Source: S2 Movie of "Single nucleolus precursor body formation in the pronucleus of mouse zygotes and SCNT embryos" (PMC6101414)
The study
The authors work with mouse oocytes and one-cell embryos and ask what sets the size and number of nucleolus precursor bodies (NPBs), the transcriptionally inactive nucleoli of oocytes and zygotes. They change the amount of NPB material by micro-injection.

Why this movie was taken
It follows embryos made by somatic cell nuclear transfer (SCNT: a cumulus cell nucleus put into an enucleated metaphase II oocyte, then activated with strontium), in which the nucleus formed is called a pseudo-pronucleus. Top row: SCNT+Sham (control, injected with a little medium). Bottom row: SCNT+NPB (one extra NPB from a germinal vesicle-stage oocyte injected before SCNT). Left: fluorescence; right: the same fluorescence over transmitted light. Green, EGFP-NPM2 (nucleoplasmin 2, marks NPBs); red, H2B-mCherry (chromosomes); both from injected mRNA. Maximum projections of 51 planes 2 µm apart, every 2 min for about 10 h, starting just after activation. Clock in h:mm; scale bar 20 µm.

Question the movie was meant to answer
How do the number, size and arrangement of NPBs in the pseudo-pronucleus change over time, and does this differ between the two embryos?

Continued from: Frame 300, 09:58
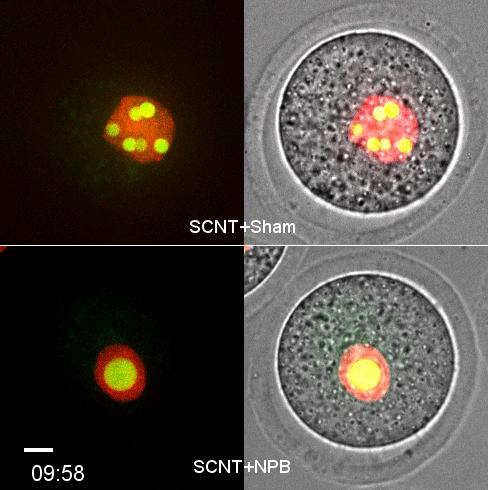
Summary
A cumulus nucleus placed in an enucleated egg is rebuilt with the egg's stored proteins: an envelope presumably re-forms, imported NPM2 concentrates inside, and NPB material assembles into round bodies. In the sham embryo, compact chromatin began to spread around 01:16–01:22 and swelled into a pseudo-pronucleus. Large bodies appeared in the H2B signal by 01:34; NPM2 rose in the nucleus from about 01:40 and in the bodies from about 01:52. About six NPBs were resolved by 03:52, and they kept their number and arrangement to 09:58 as the nucleus expanded.

In the SCNT+NPB embryo, NPM2 accumulated from about 00:24, as many small foci by 01:20. About fifteen bodies at 02:38 became eight by 03:52, four by 04:42 and three by 04:52. One sphere remained by 05:32, ringed by H2B. Fusions were complete within about two to four minutes, with nearly matching volumes, indicating liquid-like coalescence, probably driven by surface tension; nucleoli fusing in human somatic nuclei take hours to round up (PMC6879204). Intervening chromatin and differences in depth probably kept the sham bodies apart. Neither embryo showed chromosome condensation, so both probably stayed in interphase.

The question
The movie answers the descriptive question clearly and the causal one only partly. The sham embryo kept about six NPBs spread through its nucleus (03:52–09:58); fewer were resolved at 02:38, probably because of overlap. The SCNT+NPB embryo went from many small, crowded NPBs (01:20, 02:38) to one large NPB. Clear fusions are at 03:46–03:48, 04:22–04:24, 04:48–04:52 and 05:30–05:32, and the single body lasts to 09:58. It holds roughly one and a half to two times the sham's combined NPB volume, consistent with added material. In a sham-injected fertilised embryo from the same study (S1 Movie), several bodies also fused into one in each pronucleus, so coalescence does not require an extra NPB. With one SCNT embryo of each kind, projected images and different nuclear sizes, this movie cannot prove that extra material caused the coalescence.

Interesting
1. The extra-NPB nucleus stayed smaller, about 37 against 45 µm by the scale bar (09:58). A large NPB might sequester NPM2 or other factors needed for chromatin expansion. The difference is clear, but its cause is a guess and could be embryo variation. Measuring nuclear volume across NPB doses, with NPM2 supplemented, would test this.

2. The sham's upper NPB pair stayed unfused for about six hours, whereas the other embryo's NPBs merged within minutes. The pair overlaps in projection, so its bodies must lie at different depths, but they may still be close. In simulations of human nuclei, the chromatin network retards nucleolar coalescence (PMC8613291), so chromatin may be the barrier here; I am moderately confident. High-resolution z-stacks with a DNA dye, then local DNA cutting or chromatin loosening, would test this.

3. In the sham, bodies appeared in the H2B signal about 20 minutes before NPM2 concentrated in them, and the fertilised embryo in S1 Movie shows the same order. NPBs may start without much NPM2, or hold free tagged histone. The order looks real, but confidence in the reason is low, since cytoplasmic NPM2 could mask early enrichment and projections cannot place H2B inside the bodies. Single-plane imaging with another NPB marker, fixed-embryo DNA and histone staining, and NPM2-deficient eggs would test this.

